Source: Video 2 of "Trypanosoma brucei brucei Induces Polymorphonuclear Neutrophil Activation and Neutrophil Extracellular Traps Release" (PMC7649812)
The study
The authors put neutrophils isolated from the blood of healthy dairy cows together with live, motile T. b. brucei trypomastigotes (strain 427) in vitro, and test whether and how the neutrophils respond, including whether they release neutrophil extracellular traps (extruded DNA with attached proteins).

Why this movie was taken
It is the label-free live-cell part, following one parasite-exposed neutrophil as a 3D rendering. Images come from a 3D holotomographic microscope (Nanolive), at 37°C and 5% CO2, with about three parasites added per neutrophil. Colours are digital staining assigned by refractive index, not fluorescence: purple is assigned to the nucleus, green to vesicles and membrane-containing cell components. Single panel, one image per minute for 180 min; printed clock in h:min:s. A scale bar is drawn but its length is not given. The video has no caption of its own; the exposure to parasites is taken from the text.

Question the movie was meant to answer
Does the morphology of a neutrophil, including its nucleus, cytoplasm and membrane, change during three hours with trypomastigotes, and if so how and when?

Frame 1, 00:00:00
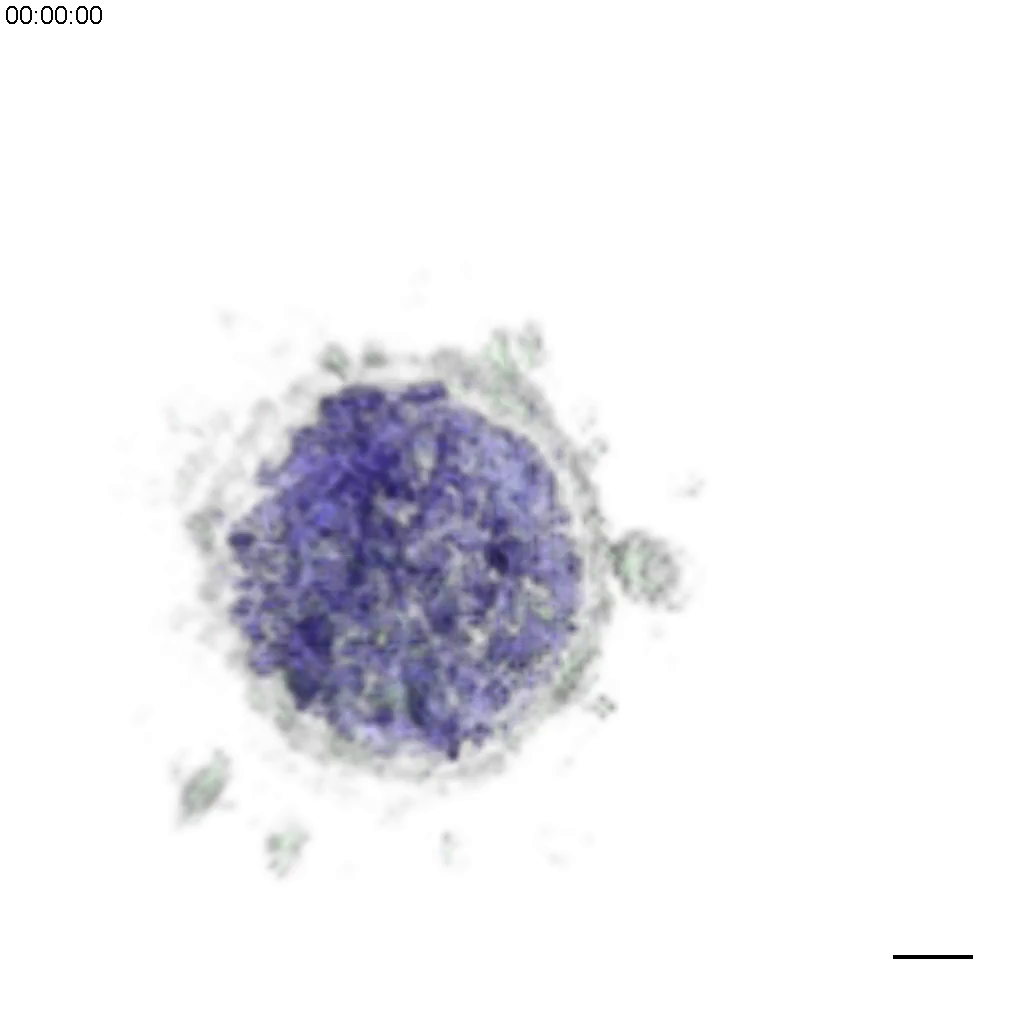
This is a bovine neutrophil, a short-lived blood phagocyte that normally carries a segmented, multilobed nucleus in a cytoplasm packed with granules of proteases, myeloperoxidase and antimicrobial peptides. A neutrophil that senses a pathogen can crawl, engulf it, degranulate and produce reactive oxygen species. It can also decondense its chromatin and extrude it as a neutrophil extracellular trap (NET). A trypanosome is a hard target, being motile, often longer than the neutrophil itself and covered in variant surface glycoprotein. The experiment asks which of these responses, if any, reshapes the nucleus, cytoplasm and membrane over three hours.

The cell is rounded and unpolarised, with no leading edge or trailing uropod. An almost continuous, membrane-rich rim encloses the nucleus-assigned material, which fills most of the cell as a coarse mass without distinct lobes. This is not a decondensed nucleus. In a companion recording of the same cell, the DNA dye DRAQ5 outlines a compact, segmented ring well inside the cell margin, so refractive index is counting dense granules with chromatin. SYTOX Green, which enters only through a damaged membrane, is still excluded. That recording also places printed time zero about 32 min into imaging, so parasites have already been present for a while. Small membrane-rich bodies lie around the cell, one touching its rim; they could be shed vesicles, blebs or debris. None has the shape of a whole trypanosome.

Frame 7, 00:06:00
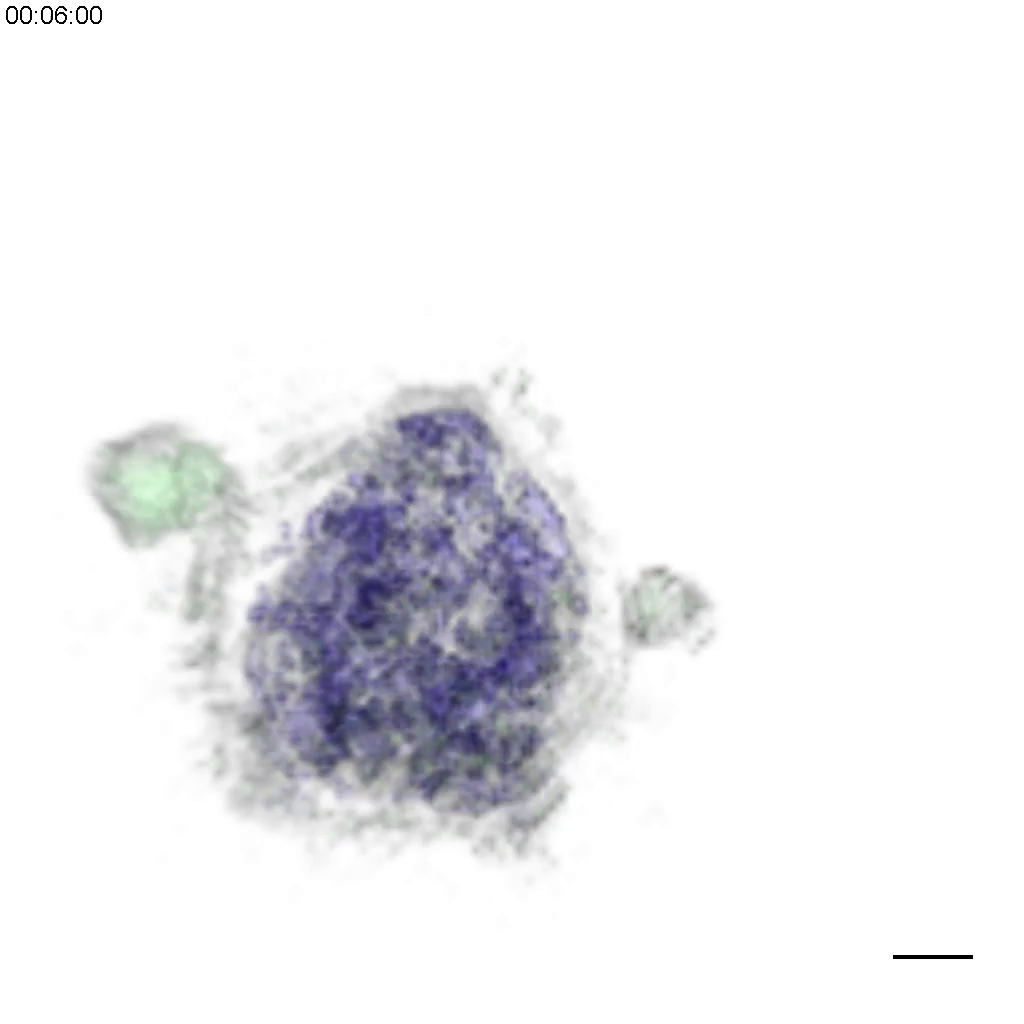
The neutrophil breaks its round symmetry and begins to polarise or spread. It stays nearly spherical for five minutes, then within the next minute narrows at one end and broadens at the other, where a diffuse, membrane-rich skirt extends past the nucleus-assigned mass. A change this fast probably reflects actin assembly at the cortex and myosin contraction. Adhesion to the substrate could also contribute, and no crawling is yet established.

A larger membrane-rich body appears beside the cell at about 4 min and enlarges by 5 min. It is separate from the rim in the rendering, but it could be the cell's own: the tip of a protrusion on a thin neck that is not rendered, or a swelling vesicle. In the companion recording its refractive signal is close to that of the cell's pale cytoplasm and about half that of trypanosomes, which argues against a parasite seen end-on. Its appearance precedes the shape change, but the narrow end does not point at it, so a causal link is unproven.

The nucleus-assigned material deforms with the cell and looks patchier, probably as nucleus and granules rearrange. It remains inside the cell outline, with no visible sign of NET release.

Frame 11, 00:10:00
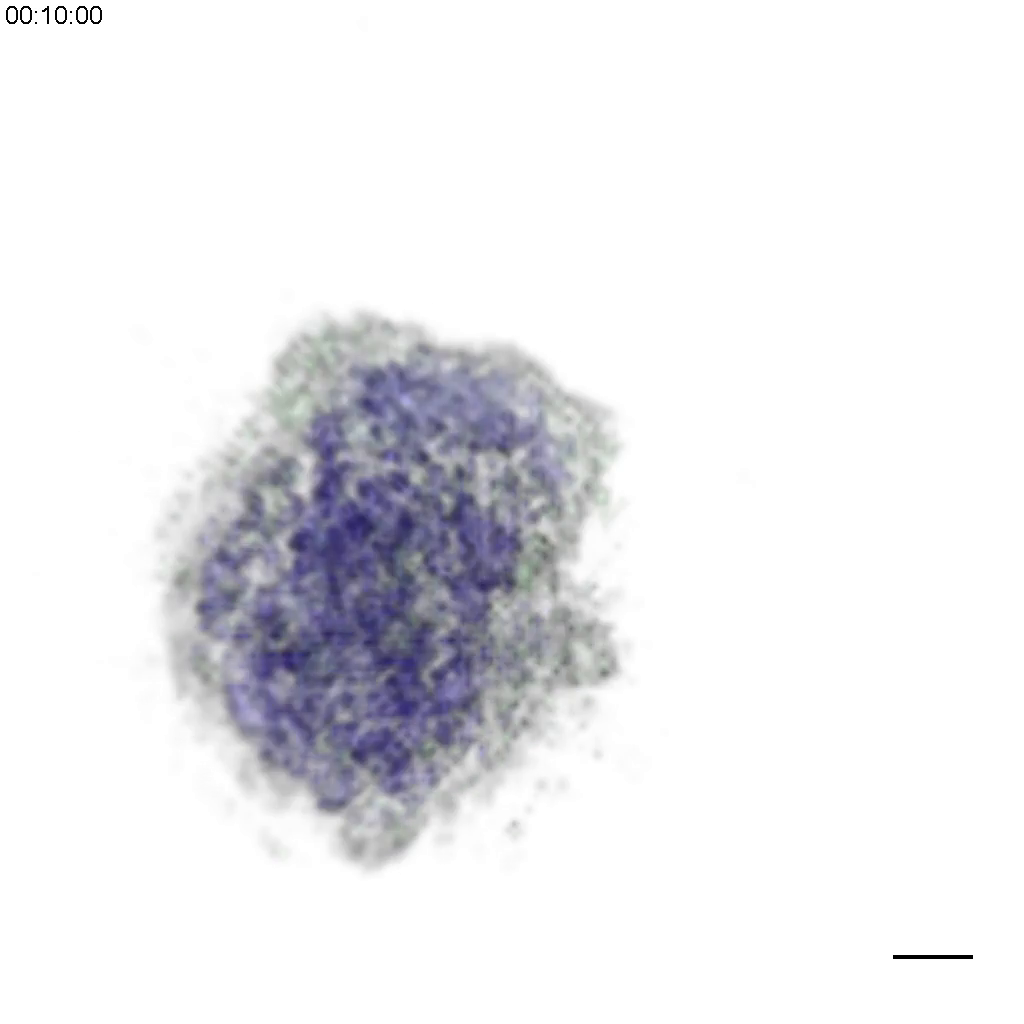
The neutrophil now protrudes repeatedly, and its first pseudopod joins the larger neighbouring body. By 7 min pseudopod and body form one continuous, smooth extension. By 8 min that link has withdrawn: the body stands apart again and fainter, while a new rounded lobe bulges from the neighbouring flank. At 9 min the body is gone and the outline is smooth. The cell may have reached for a foreign or shed body and covered or engulfed it. Equally, the body may have been the far end of its own protrusion, now pulled back; the two have similar texture, and no cup or phagosome is resolved.

The pseudopod and lobe are smoother and paler than the nucleus-assigned mass, so they are probably actin-rich cytoplasm rather than chromatin. By 10 min the lobe has given way to several membrane-rich bulges in different directions, one meeting the smaller body on the opposite side. The cell is therefore repeatedly remodelling its cortex without holding one front or clearly crawling. The nucleus-assigned material stays inside the outline, and SYTOX Green is still excluded in the companion recording, so there is no evidence of NET release.

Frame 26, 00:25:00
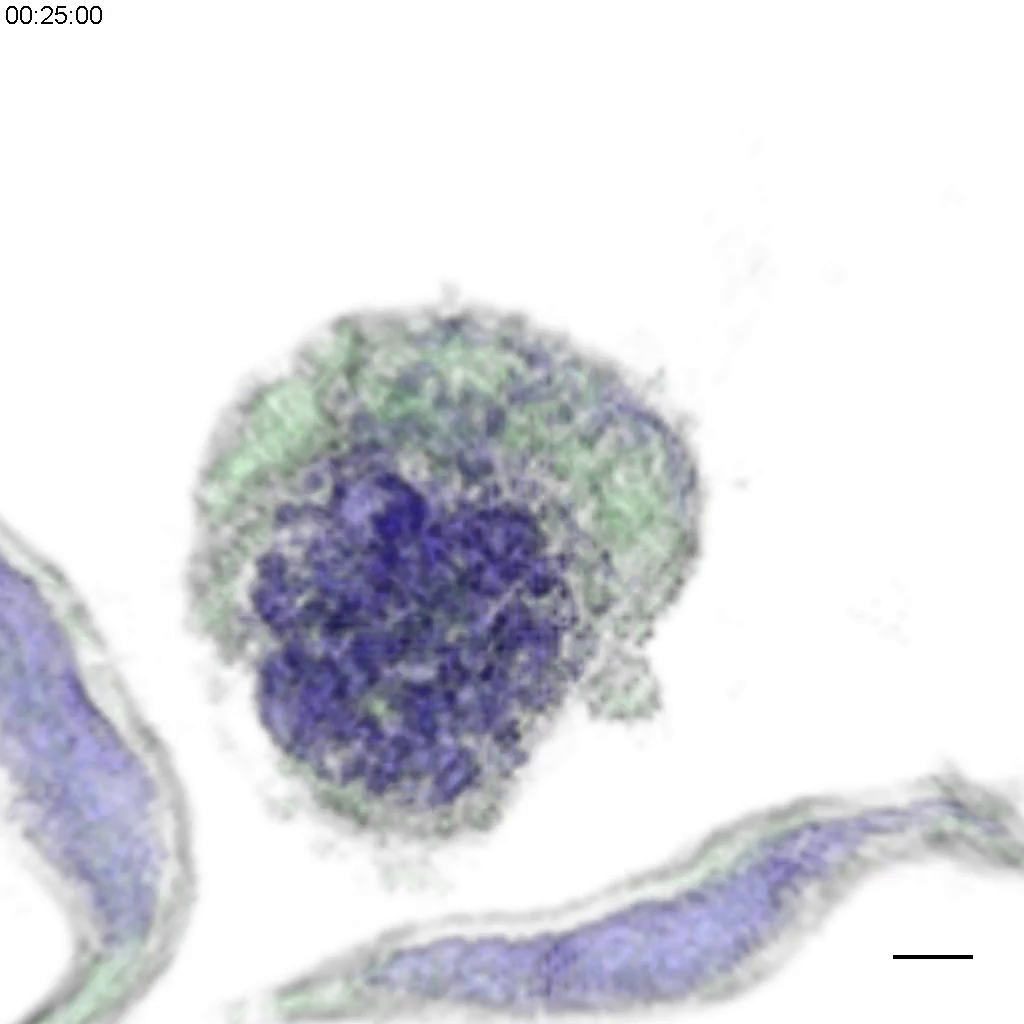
The neutrophil has sorted its interior into two zones and now holds a stable polarity. At 12 min it still carries a pointed bulge on the narrow side, which is gone by 18 min. Meanwhile membrane-rich cytoplasm gathers into a broad crescent on the opposite side, clear by 20 min. The nucleus-assigned mass withdraws from that crescent, becoming denser with rounded, lobe-like contours. This fits the nucleus lying behind an organelle-rich front, as in crawling neutrophils elsewhere, though the cell barely travels. There is no chromatin swelling or release.

Slender, tapering bodies, very probably trypomastigotes, enter from outside the field. One appears at 22 min and two stretches flank the cell by 25 min, with no contact visible. Sorting began before these arrived, and the crescent faces away from them, so they are not its evident trigger; soluble parasite products or unseen earlier contact remain possible. Nuclear staining fills most of each parasite, far beyond its small nucleus, confirming that this assignment is not DNA-specific.

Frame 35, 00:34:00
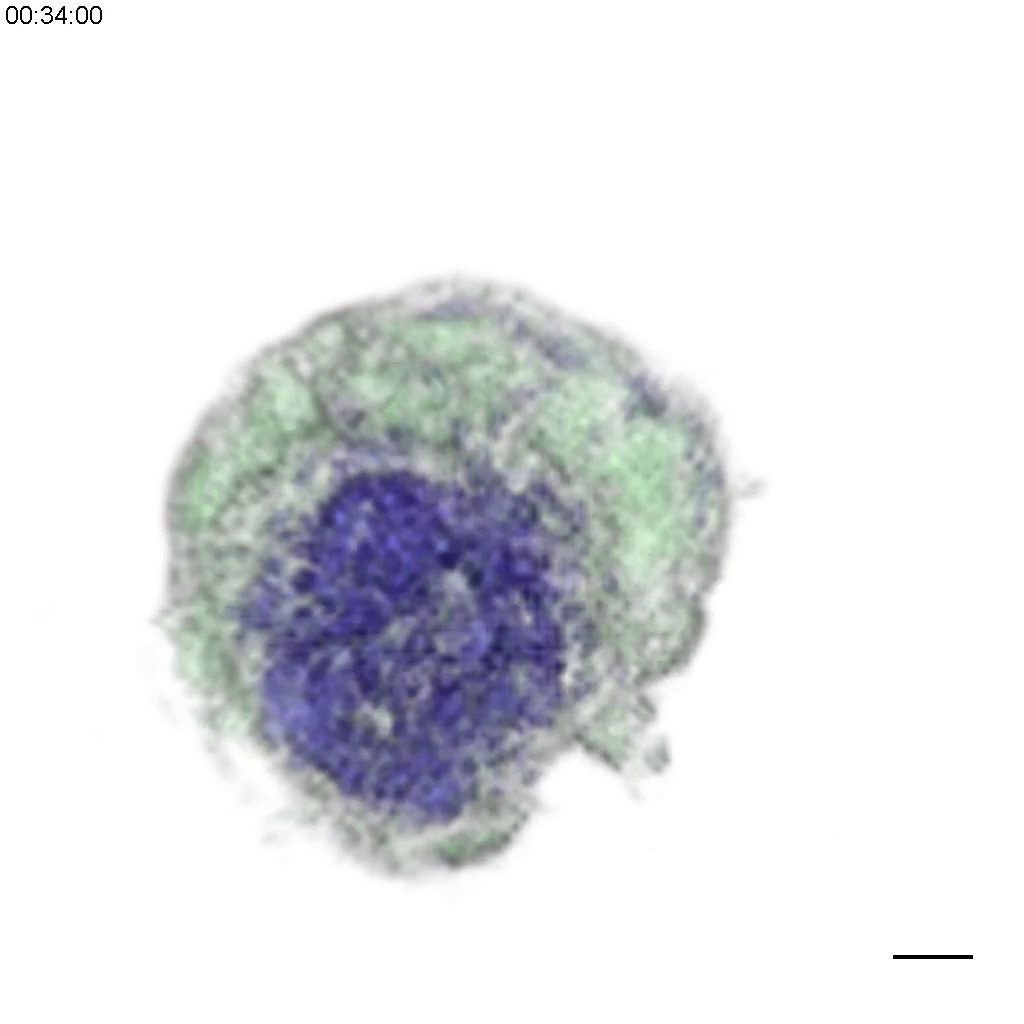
The neutrophil keeps its polarity and strengthens it slightly, although live parasites pass close by without visibly being caught. The trypomastigotes lie in new positions in almost every image and leave the field by 32 min, as expected of flagellum-driven swimmers. One ends close to the cell's flank at 31 min, but no pseudopod reaches for it and no contact is resolved.

The membrane-rich crescent becomes broader and more distinct, and the cell spreads slightly, probably as organelles and granules collect in a flattening, adherent cytoplasm. The nucleus-assigned mass stays on the opposite side; its contours look somewhat less lobed by 34 min. This is overlap of granules and lobes rather than nuclear rounding, because DRAQ5 in the companion recording still outlines a compact, segmented ring. That recording does carry one new sign: from about 29 min a first trace of SYTOX Green appears on these lobes. It is only around one hundredth of the final level, but it suggests that the membrane is starting to let the dye in. A thin veil on one flank disappears whenever a parasite lies beside it, which probably reflects image reconstruction rather than membrane retraction.

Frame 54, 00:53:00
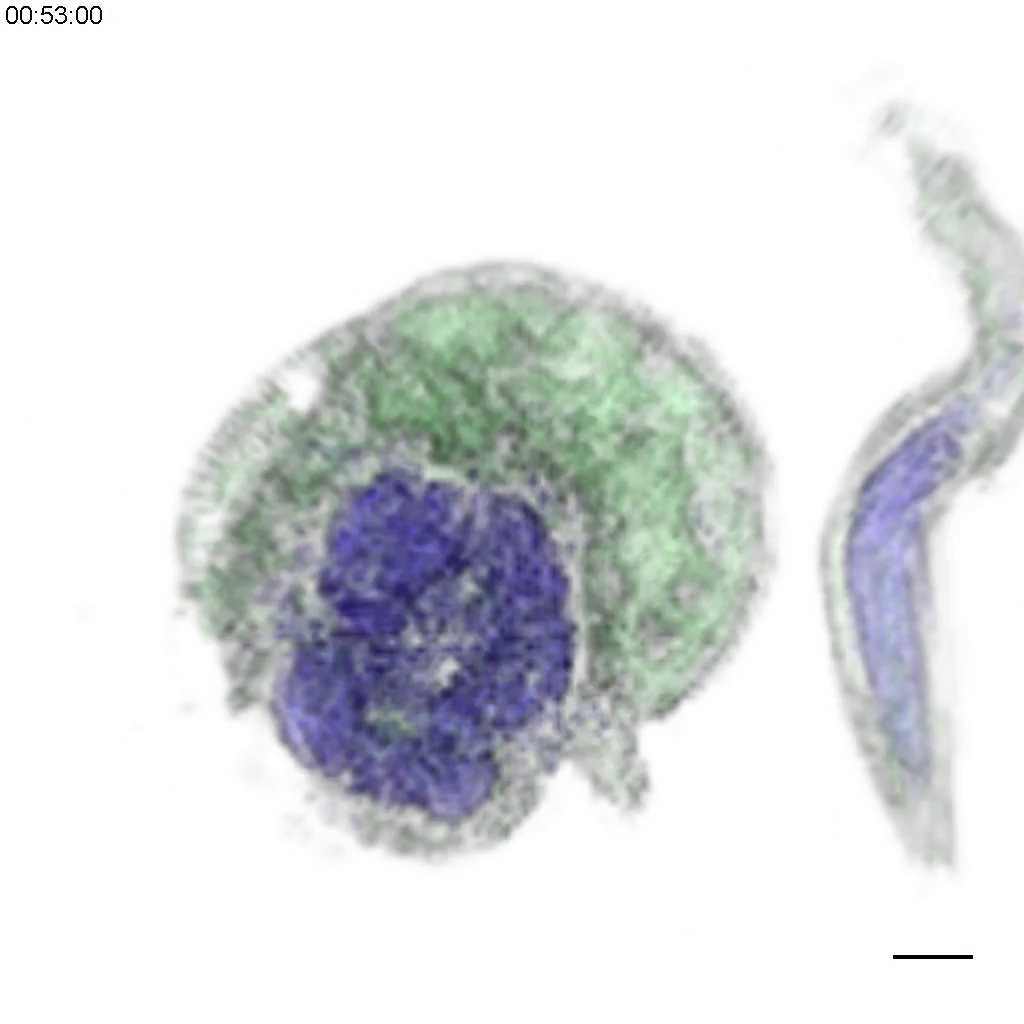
The neutrophil spreads its organelle-rich front while its membrane slowly begins to leak. The crescent widens into a smooth fan and its outer edge advances, while the rear barely moves, so this is spreading more than crawling. Continued actin-driven flattening is the likely cause. In the companion recording SYTOX Green on the nucleus rises to about 5% of its final level by 42 min and 10% by 48 min, so the cell is becoming permeable even as it spreads. The small spike at the front's edge is lost by about 44 min. The stub near the rear is not a newly formed tail: it can be followed back to the small body beside this flank at printed time zero, so it is a long-lived bleb or attached particle.

The nucleus-assigned mass becomes more sharply bounded, and the stain scattered around it thins out. Rounded lobes now surround a paler centre, as expected of a segmented bovine nucleus and matching the lobed ring of DNA dye. A thinner cell with fewer overlying granules could explain the clearer view. Nothing indicates chromatin swelling or release.

A trypomastigote returns at 43–44 min, and its tip comes closest to the stub at 45–46 min. It is not held: parasite segments lie farther away at 50 min, and one lies alongside the front at 53 min without visible capture.

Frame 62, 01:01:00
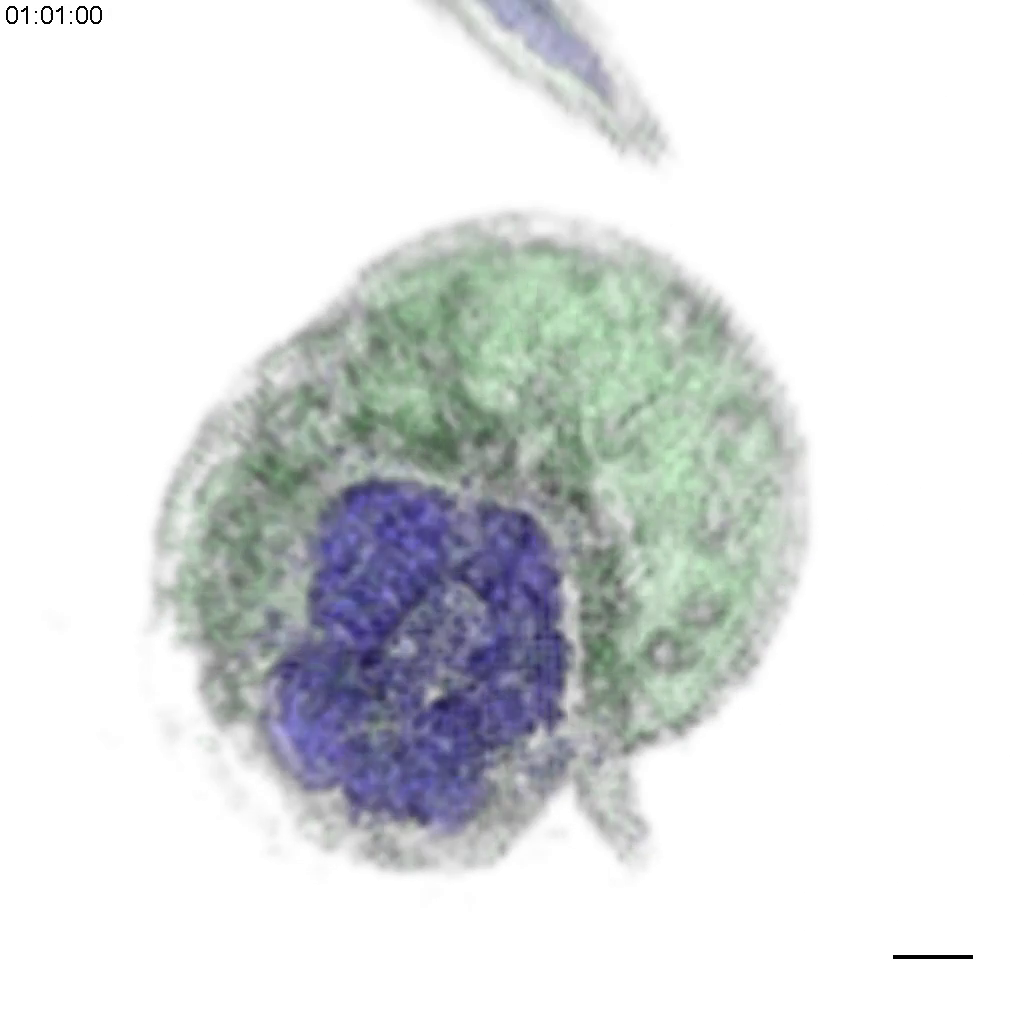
The neutrophil holds its spread, polarised shape while its membrane keeps losing its barrier, and it does not visibly respond to a parasite passing its front. The fan-shaped edge lies only slightly farther out by 61 min, so spreading has probably slowed. SYTOX Green in the companion recording reaches almost a quarter of its final level over this interval.

The trypomastigote lingers longer than the earlier visitors. It barely shifts between 53 and 54 min, passes around the front with its bent body close to the edge by 58 min, and is mostly out of view at 61 min. A narrow gap remains visible, and the front neither bulges toward it nor wraps it. The parasite's slower displacement could reflect drag near the substrate or weak motility; tethering outside the field is also possible, but no attachment to this cell is seen. The neutrophil's own lack of response may reflect its failing membrane.

Small ring-like bodies in the organelle-rich cytoplasm look clearer, perhaps vacuoles; nothing shows that they contain parasite material. The nucleus-assigned lobes still enclose a paler centre, and the DNA dye keeps the same lobed ring, without swelling or release. The attached stub persists as a slender process.

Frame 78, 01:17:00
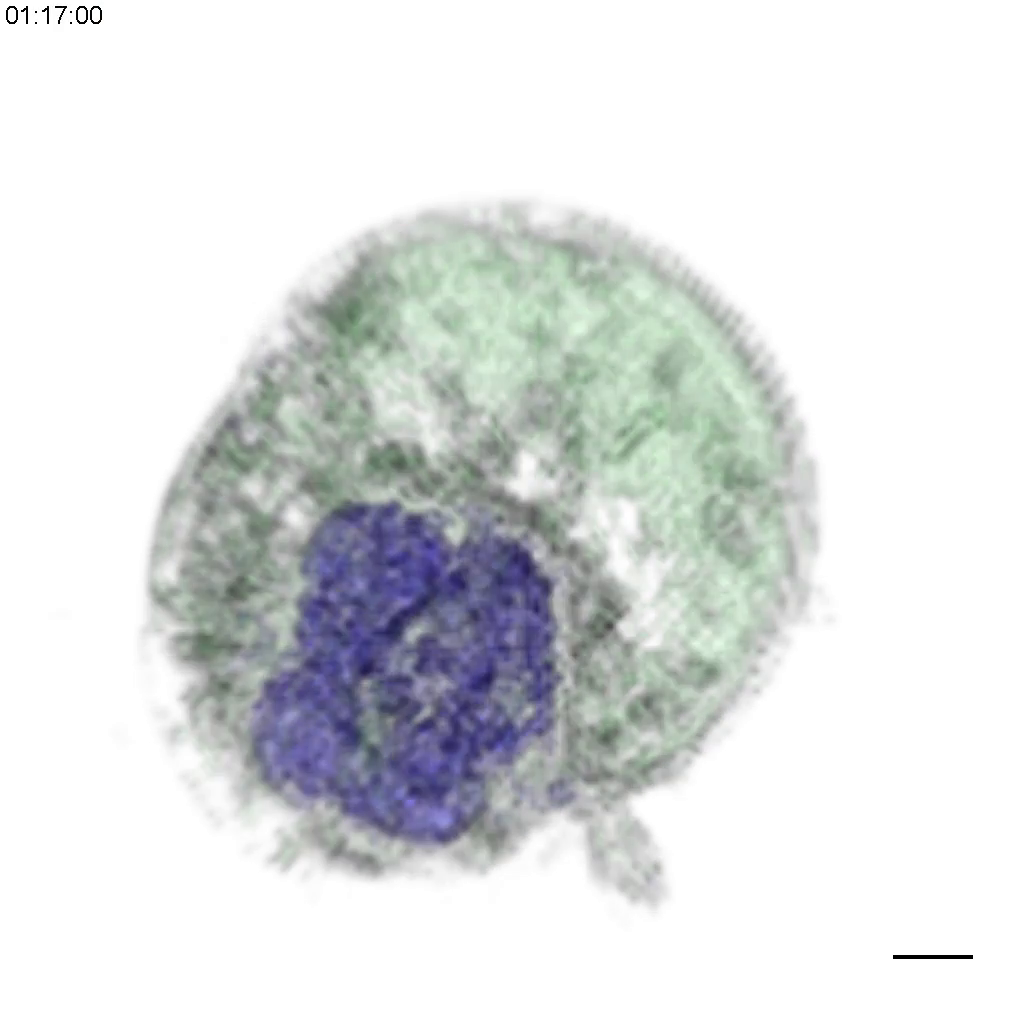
The neutrophil's cytoplasm starts to empty as its membrane becomes more permeable, while its footprint still grows by about a tenth. Small pale gaps open between the nucleus and the organelle-rich front by about 66 min. They persist and enlarge into an irregular arc by 77 min, too steadily to be minute-to-minute flicker. The front beyond them looks smoother, and the ring-like bodies near its rear end are no longer distinct. The gaps are regions of lower refractive index. Over the same minutes SYTOX Green in the companion recording climbs from a quarter to half of its final level, so dilution or loss of cytosol through a leaky membrane is now a likely cause. Displaced granules, thinning or fluid-filled vacuoles could add to it.

The nucleus keeps its rounded lobes and position, and the DNA dye still marks a compact lobed ring, with no swelling or release. Dye entry before any loss of lobes differs from NETosis in stimulated human neutrophils, where chromatin first expands to fill the cell and the membrane ruptures afterwards (PMC6138659). The trypomastigote stays beyond the front and is gone by 72 min, while the gaps keep growing, so they do not require its continued proximity.

